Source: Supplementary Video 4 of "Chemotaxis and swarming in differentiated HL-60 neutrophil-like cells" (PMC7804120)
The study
The authors differentiate the human leukemia line HL-60 into neutrophil-like cells (dHL-60) and compare their movement with that of primary human neutrophils, using microfluidic channels and glass slides patterned with clusters of zymosan particles.

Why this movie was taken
It is the untreated dHL-60 recording in the patterned-zymosan assay. From file order and caption it should be dHL-60; a similar-looking movie shows primary neutrophils, so this is not fully certain. The caption does not say clearly which differentiation protocol was used. Nuclei are blue (Hoechst); the zymosan itself is not labelled in blue. The field holds four zymosan spots in a two-by-two array, stated as 140 µm in diameter and 500 µm apart, which the caption says are marked by broken red circles. Cells were loaded at 2.5 million per mL on a fibronectin-coated surface. Red on-screen text includes a clock, running from 0 to 3 h, and the authors' phase names. The printed scale bar is 50 µm, but it does not seem to fit the stated spot spacing, so treat sizes with caution.

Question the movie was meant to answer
How do dHL-60 cells move and distribute over time in relation to the zymosan spots?

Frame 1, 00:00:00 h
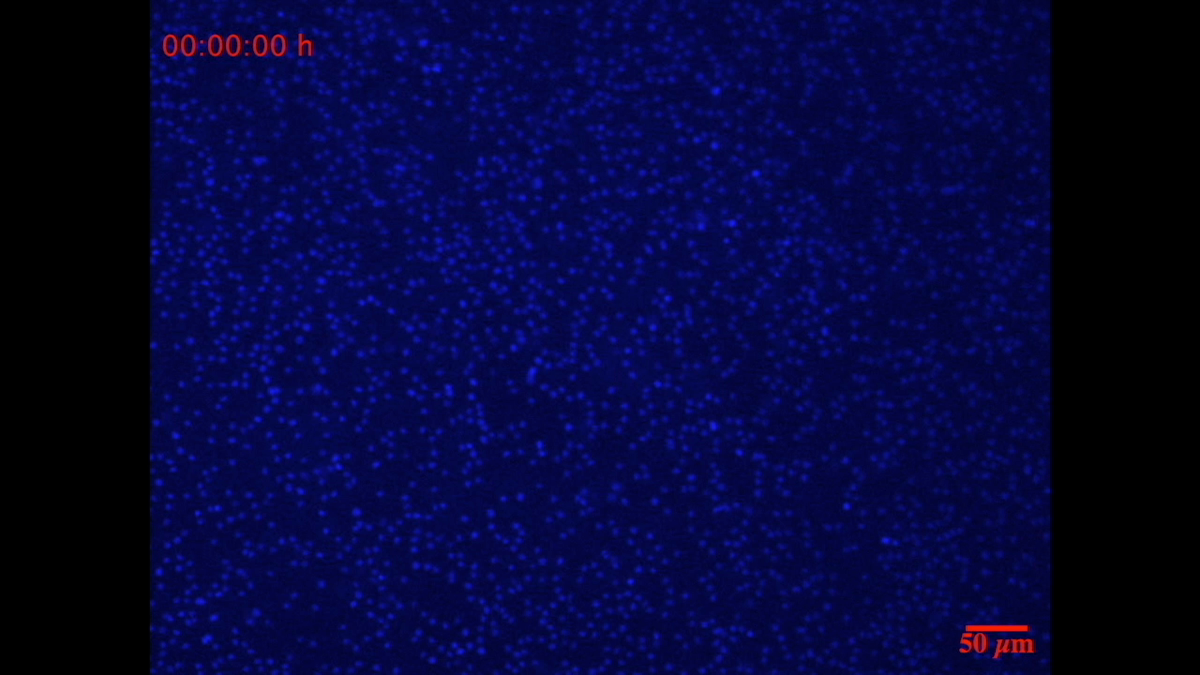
The system is a layer of neutrophil-like cells, most likely dHL-60, on a fibronectin surface that their integrins can grip, with four islands of zymosan (yeast cell-wall particles) as targets. In primary neutrophils, β-glucan receptors such as Dectin-1 and CR3 recognise zymosan on contact. The first cells to engage it phagocytose particles and release attractants, notably LTB4, which neighbours sense through G-protein-coupled receptors. Those neighbours polarise, crawl in and release more attractant, so a few chance encounters can grow into a swarm. The experiment asks whether a differentiated leukemia line can find the targets, relay the signal and build and hold clusters as primary cells do.

At time zero the population has not organised around any target. Hoechst-stained nuclei lie scattered as single cells across the whole field, with only occasional pairs or small groups and no two-by-two pattern of accumulation. The local unevenness, including some sparser patches, probably reflects how the cells settled after loading. Because only nuclei are labelled, the frame cannot show leading edges, phagocytosis or the zymosan itself, and one frame cannot show whether cells are already crawling. This near-random distribution is the baseline against which recruitment can be judged.

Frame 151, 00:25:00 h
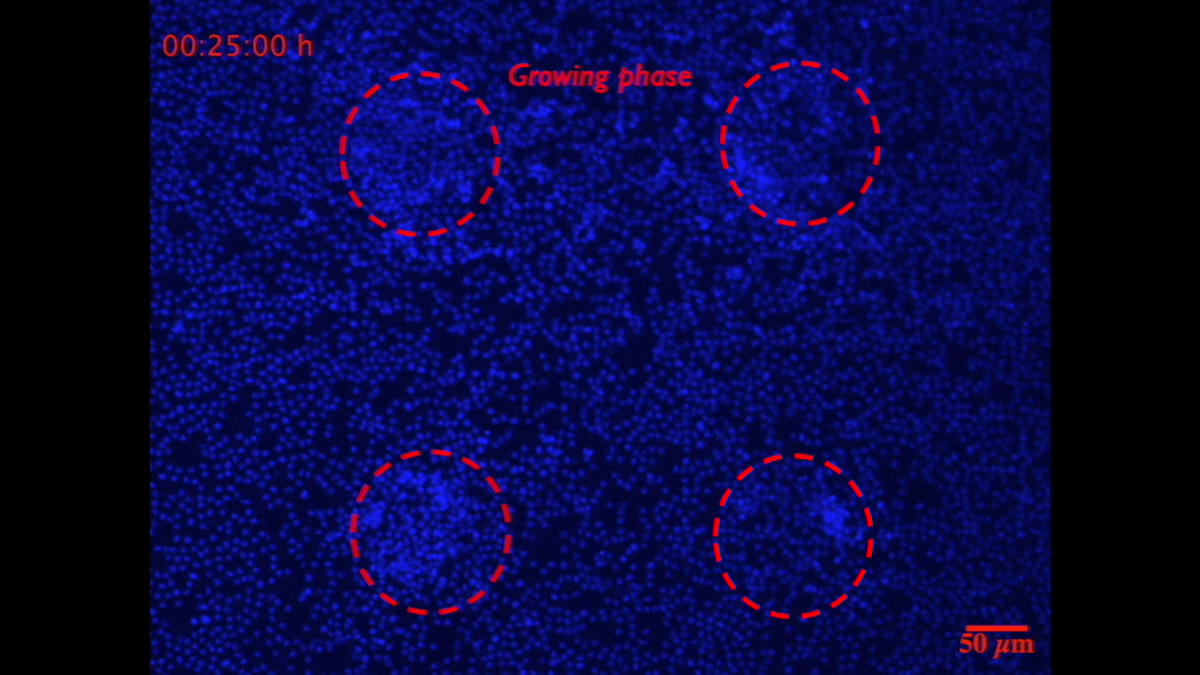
The cells have moved from scattered searching to building clusters on the zymosan, unevenly across the four targets. For about 10 minutes the spots barely stand out. The lower-left spot then leads: small groups appear in it by 15 minutes, and it keeps filling to 25, while the upper-left one rises more gradually and exceeds its own crowded surroundings only modestly. By 25 minutes the right spots hold only off-centre patches, consistent with a few local contacts seeding growth, though patchy zymosan could do the same. The lag followed by faster filling fits a relay in which engaged cells release attractants such as LTB4, which patterned zymosan is known to trigger in neutrophils (PMC10777075), but random crawling and capture on sticky particles could also contribute; nuclei alone cannot separate these.

Visible nuclei also about double across the whole field in the first 20 minutes, far too quickly for division, so cells are probably still settling, with Hoechst uptake and sharper focus, especially at 20 minutes, making more visible. The time-zero layer was therefore an incomplete baseline; recruitment is better judged against surrounding density at the same moment. Between spots, cells now form small groups separated by gaps, suggesting that they are moving and adhering to one another there too.

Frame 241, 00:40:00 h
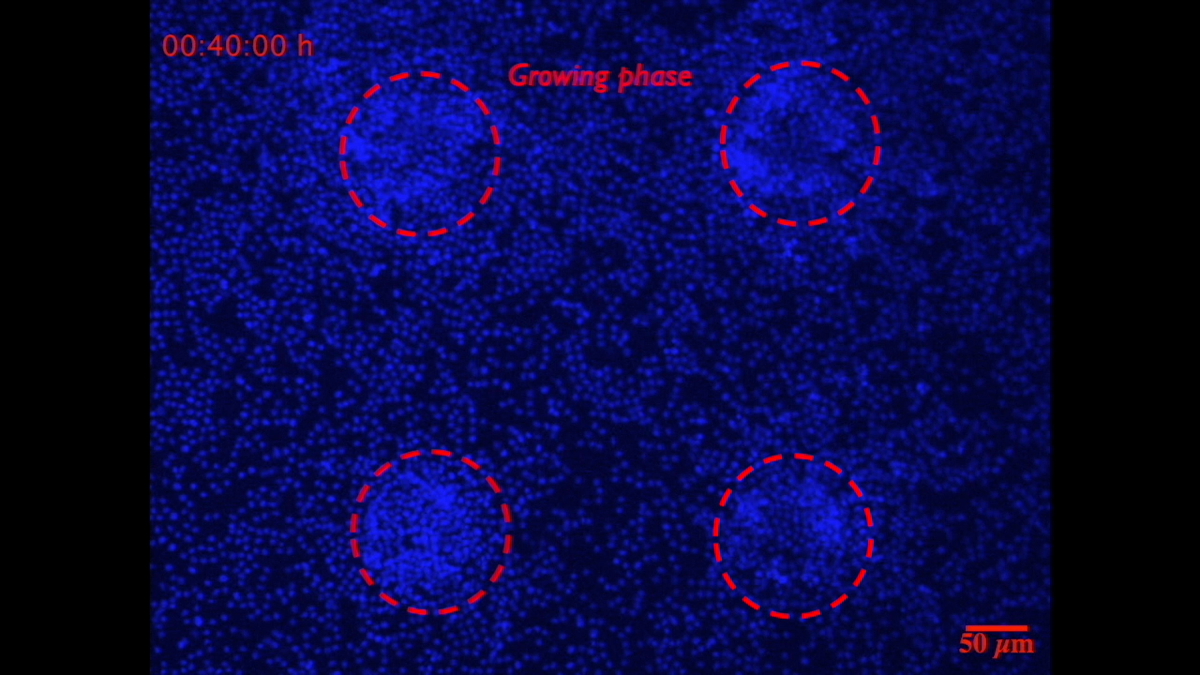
All four zymosan islands are now gathering cells, so the right-hand targets were slower to start rather than unresponsive. The lower-left cluster fills most evenly, though its edge is still loose. The lower-right one gains further patches beside its original patch, and the upper-right one builds mainly along its margin by 40 minutes, leaving a sparser centre. Incoming cells may be stopping where they first meet particles or other cells, though uneven zymosan could also set this pattern. Blurred, overlapping nuclei suggest that cells are beginning to pile up.

Wider gaps open in the layer, notably between the lower targets, while nuclei also crowd just outside the upper ones. This local redistribution supports active recruitment over continued settling alone, and probably reflects relayed attractant, but images five minutes apart cannot establish directed paths. Many small groups between targets have loosened into separate nuclei, so the adhesion I suggested earlier was probably mostly transient contact.

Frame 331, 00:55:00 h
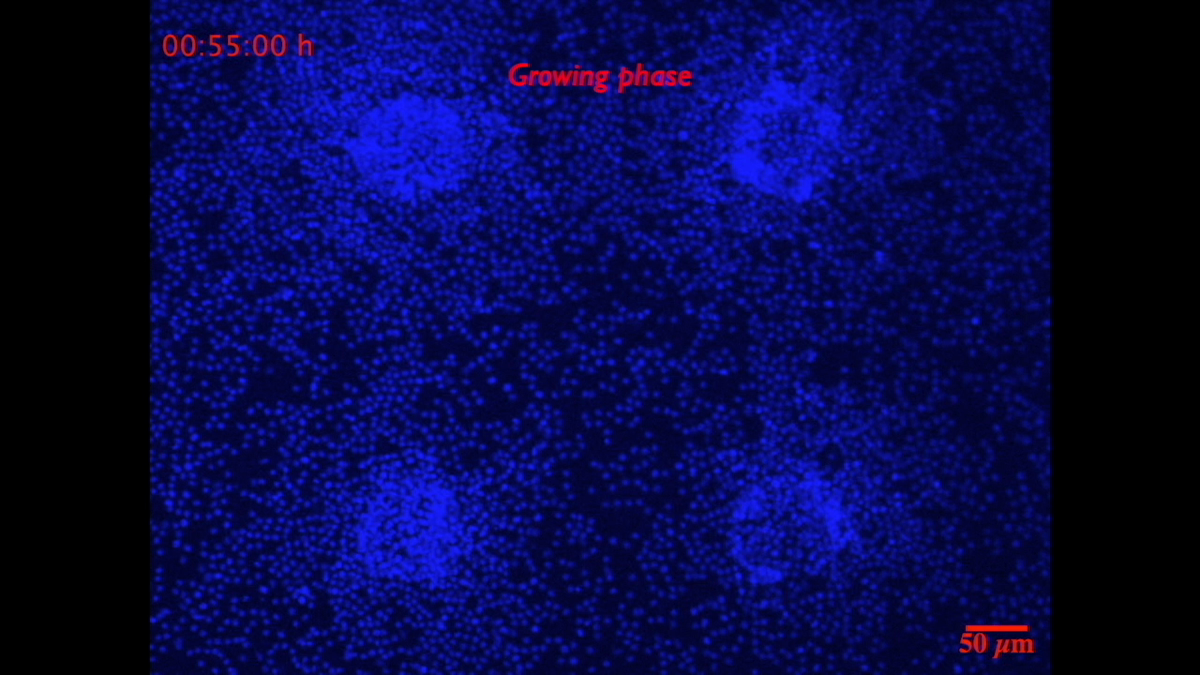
The clusters are tightening while the surrounding cells draw in. The upper-left island changes most: its loose patches fill in by 50 minutes, then condense by 55 into a compact, sharply edged disc smaller than its earlier footprint. Cells are probably pulling together through integrin adhesion and actomyosin contraction while others pile on top, though nuclei cannot show this directly.

Both right-hand islands organise as rings. The upper-right rim thickens around a centre that still holds separate nuclei, and the lower-right patches now trace a broken rim. This repeated pattern fits cells stopping at the first particles they meet, or zymosan that dried more densely at the spot edges.

Each target now has a crowded halo extending well beyond it, while the ground midway between targets thins. Random crawling with capture on contact would not readily build such halos, so a diffusible attractant, plausibly LTB4, looks more likely, although cells queuing behind a packed margin could contribute.

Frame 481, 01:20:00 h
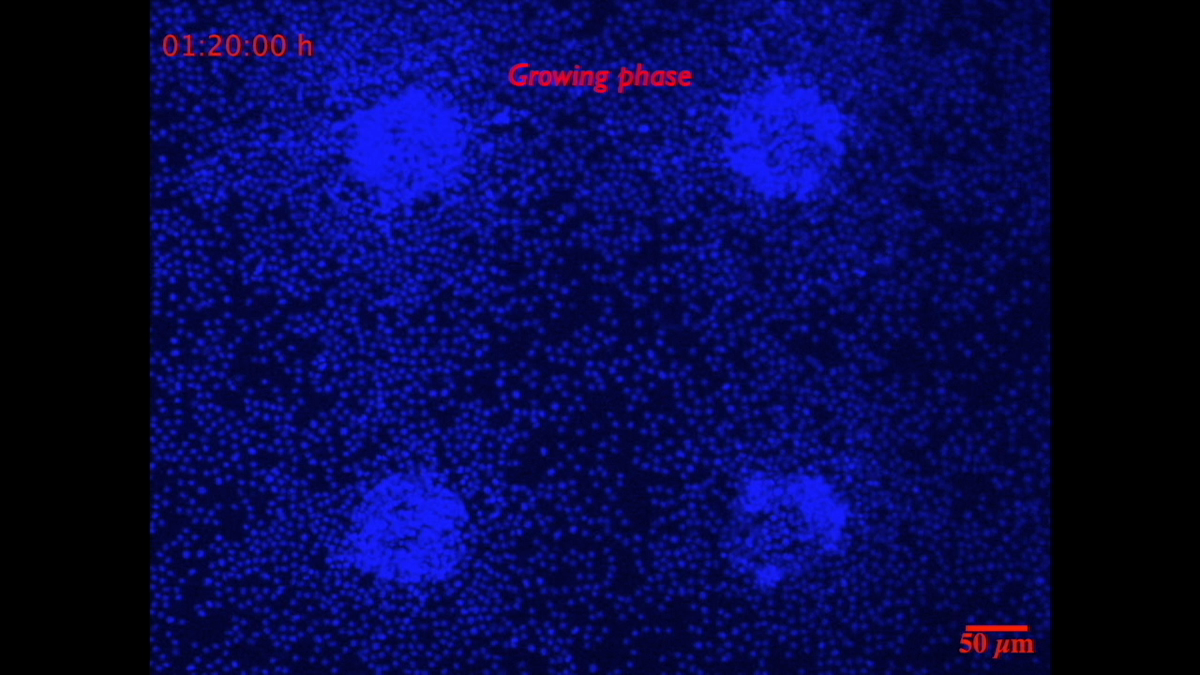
The upper islands now grow mainly by packing more cells into a fixed footprint, while the lower ones still gain dense area. The upper-left disc keeps about the width it reached at 55 minutes and becomes steadily denser. The upper-right ring closes gradually: its centre gains nuclei throughout but is still less dense than its rim at 80 minutes. Its centre can therefore hold cells, which favours early arrivals stopping at the rim over absent central zymosan, although cells may be climbing over one another. The lower-left disc gains a sharp edge from about 70 minutes.

These three islands are roughly 150–175 µm across if judged by spot spacing, close to the stated 140 µm spots, suggesting that particle contact limits where cells are retained. The lower-right island instead concentrates its broken rim into separate dense patches. Its centre is not empty but holds separate, unpiled nuclei, perhaps because cells engage less firmly there. A small clump beside the upper-left island persists from 65 minutes, possibly on stray zymosan.

Many cells remain outside, and the layer between the left targets has refilled a little, so recruitment has not steadily drained the surroundings.

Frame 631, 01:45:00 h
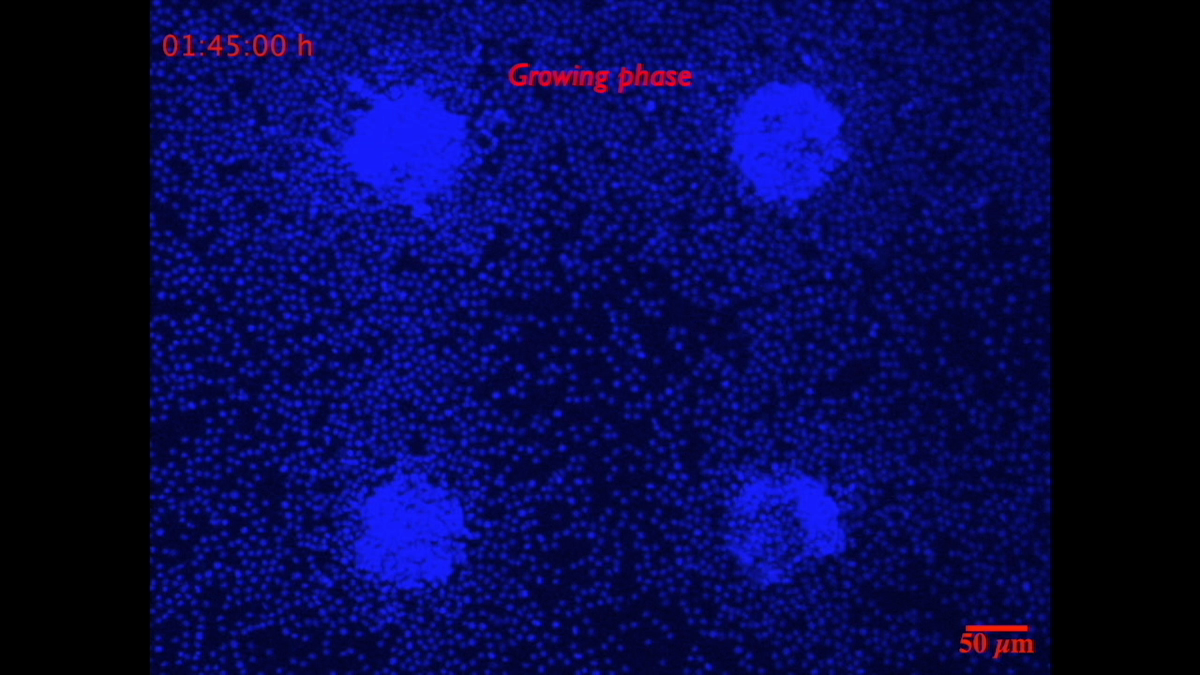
The clusters keep gaining cells within nearly fixed footprints, probably by stacking. The upper-left island becomes so dense that its nuclei merge into a saturated signal, which hides any further piling up. By 105 minutes short tongues of nuclei project from its margin, perhaps cells joining in chains or spilling off a full target. The lower-left disc packs more tightly, and the upper-right centre finally becomes about as dense as its rim between 95 and 105 minutes, so the ring has become a sharply edged disc.

The lower-right patches rearrange rather than condense evenly: the lower clump spreads into a band at 85 minutes and is mostly dispersed by 90–95, while the upper and right arc grows denser. The patches therefore probably keep exchanging cells, with less firm engagement in the centre. The small clump beside the upper-left island also loosens, so its hold is weak.

Halos persist, yet many evenly spaced single cells remain between the left targets, suggesting the attractant is short-ranged or many cells respond poorly.

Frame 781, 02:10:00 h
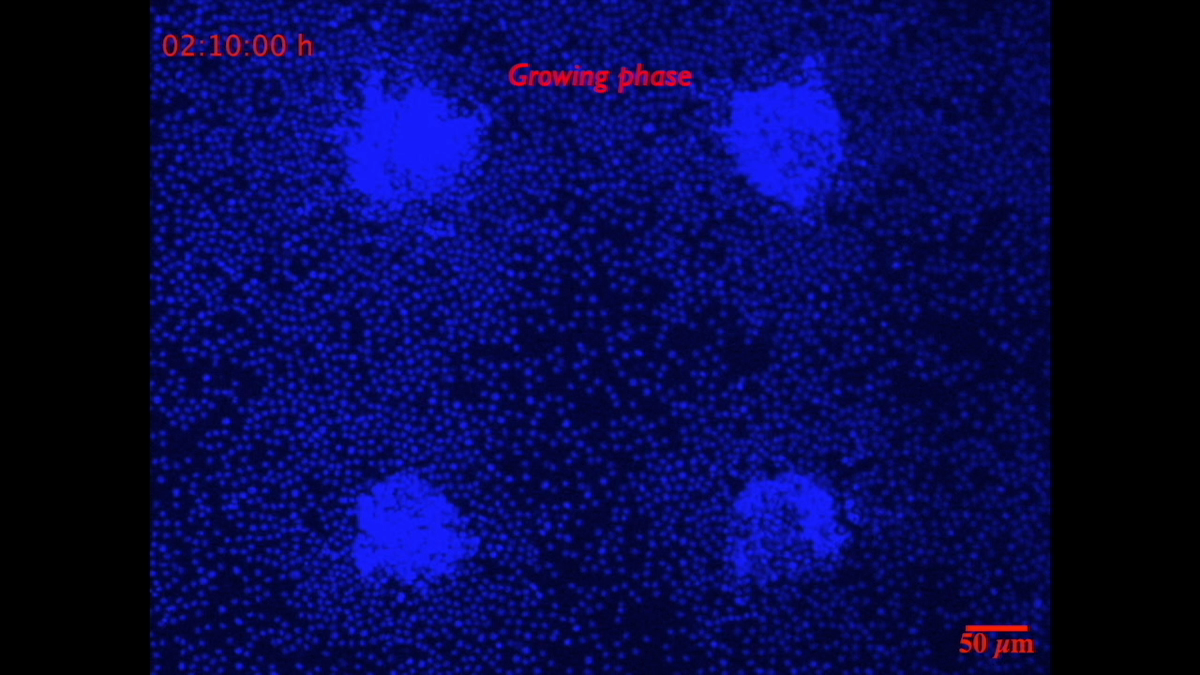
The clusters are in a dynamic plateau: their cells keep rearranging while the footprints no longer widen, although the authors still call this the growing phase. The upper-left island pulls in or loses its longest tongues by 110 minutes. A small clump then lies just below its margin, touches it again at 120 and sits farther out by 125–130 minutes, so at least one tongue probably shed cells instead of feeding them in. At 130 minutes a new column of nuclei projects from the upper margin, so such protrusions recur. Stacked cells without direct particle contact may be held only by weak cell–cell adhesion.

The upper-right disc stays filled but becomes more angular and mottled, with separate nuclei showing in its lower part. The lower-left disc stays dense with a shifting margin, and the lower-right island remains an incomplete ring whose centre is slowly gaining cells, consistent with persistent differences in zymosan or in cell engagement.

Single nuclei form a fairly continuous population between the upper and lower targets on each side, while the middle of the array stays sparser. Cells are therefore available nearby, so limited capture or responsiveness, more than exhausted supply, probably caps growth.

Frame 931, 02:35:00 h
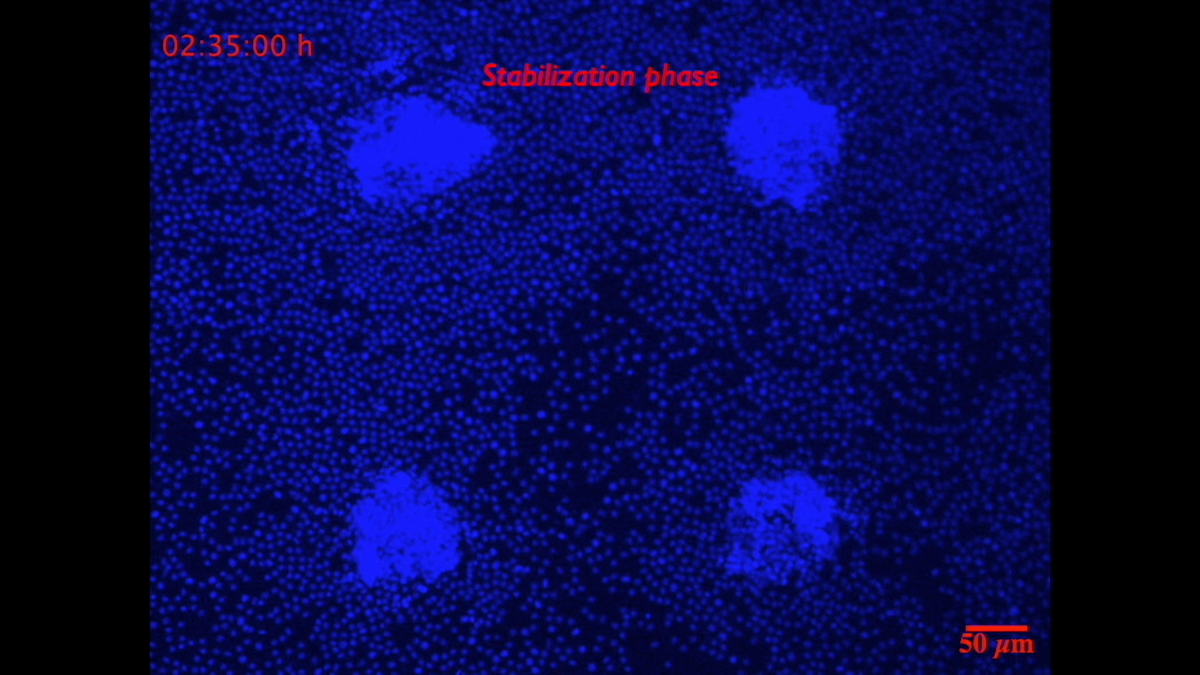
The clusters have settled into a turnover state in which retained cells keep repacking without extending the footprints. The authors' change to "stabilization" at 150 minutes comes well after the footprints stopped widening, and stable size does not mean static cells. The shed clump below the upper-left island is no longer distinct by 135 minutes, so its cells probably dispersed, supporting weak cell–cell adhesion.

That island then reshapes most between 150 and 155 minutes: its upper margin recedes, leaving strands and small groups of nuclei beyond a looser gap, while the dense mass extends sideways into a point. Actomyosin contraction may be pulling the stack together and leaving poorly anchored cells behind, though active departure is also possible.

The upper-right mass becomes denser and rounder, whereas the lower-right centre fills slowly but stays less dense than its arc. The single-cell layer outside thickens a little, so the halos stand out less; cells leaving the clusters or arriving from outside the field could both supply it. More cells nearby without cluster growth strengthens the case for limited capture or signalling. Receptor desensitisation through GRK2, which limits swarming in mouse neutrophils (PMC9038224), could contribute but is untested here.

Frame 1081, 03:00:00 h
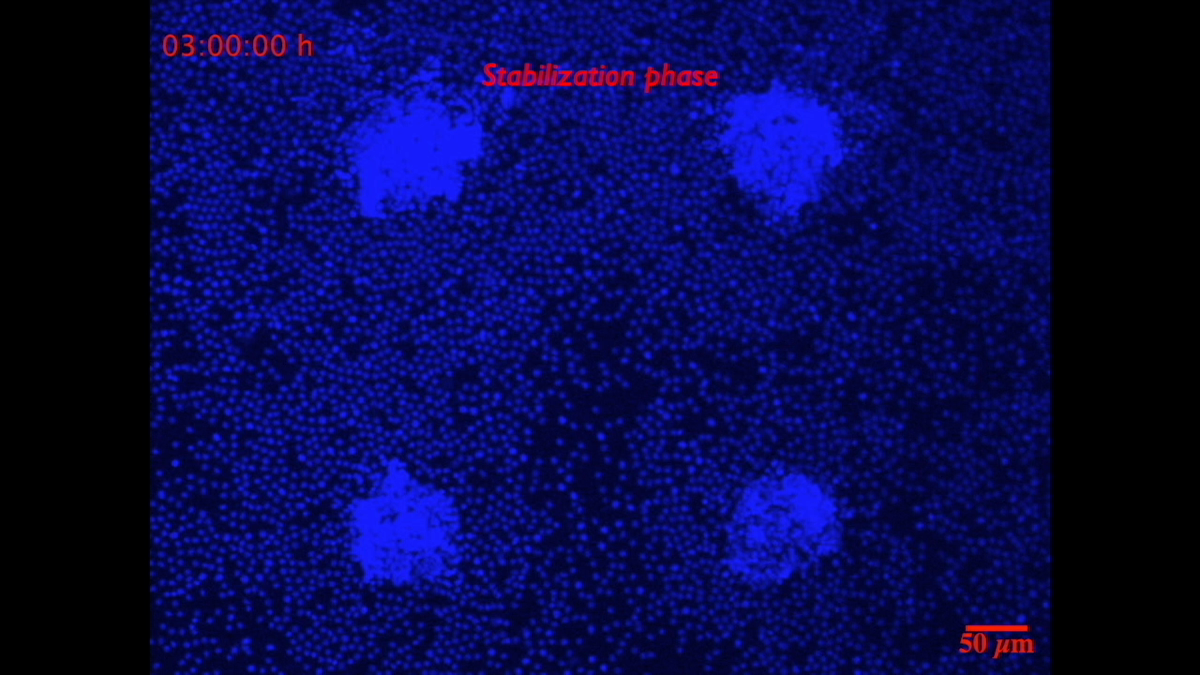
The clusters neither merge nor dissolve through the final 25 minutes, while their cells keep redistributing. The upper-left island draws in its pointed extension by 160 minutes and shrinks slightly to about 165. From 170 a plume of loose nuclei bridges the gap along its upper margin. The strands there were therefore not simply left behind by a one-way contraction, as I suggested; the stack probably shifts back and forth as cells rejoin or spread out.

The upper-right disc becomes more mottled, most clearly from about 170 minutes, with dark gaps between its nuclei and stray nuclei along its outer side, perhaps because some stacked cells are leaving, although a focus change could contribute. The lower-right island is now a mottled but more continuous disc, the end of a slow filling of its centre since about 110 minutes. Slow or weak engagement there therefore fits better than a bare centre.

The layer of single cells keeps thickening, even in the sparse middle of the array, until the halos are only slightly denser than their surroundings. The early gradient of cells toward the targets has thus largely levelled out, as expected if attractant release or sensing fades, though the nuclei cannot show which. Supply is clearly not what limits the clusters.

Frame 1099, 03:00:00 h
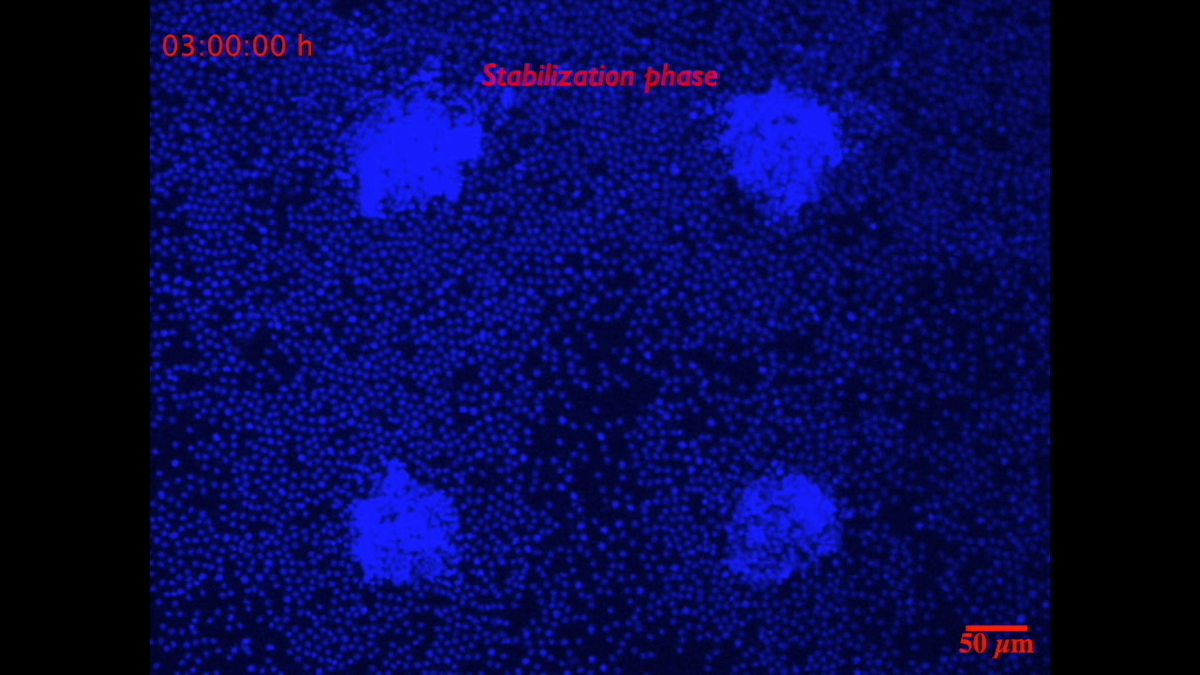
The system has not advanced: the clock stays at 3 h and each nucleus keeps its position, so this is the last recorded moment held on screen. The stillness says nothing about whether the cells have stopped moving or the clusters have reached a final steady state.

At this endpoint the population has built a separate cluster on each of the four targets, packed to different degrees, while many single cells remain between them. The movie therefore shows that these cells, most likely dHL-60, can accumulate on zymosan and keep clusters there for hours. A relayed attractant such as LTB4 remains the probable explanation for the early halos, but nuclei alone cannot confirm it. Weak capture or signalling likewise remains a guess for why so many cells stay outside, since the movie cannot show which of them sense the attractant or carry the receptors.

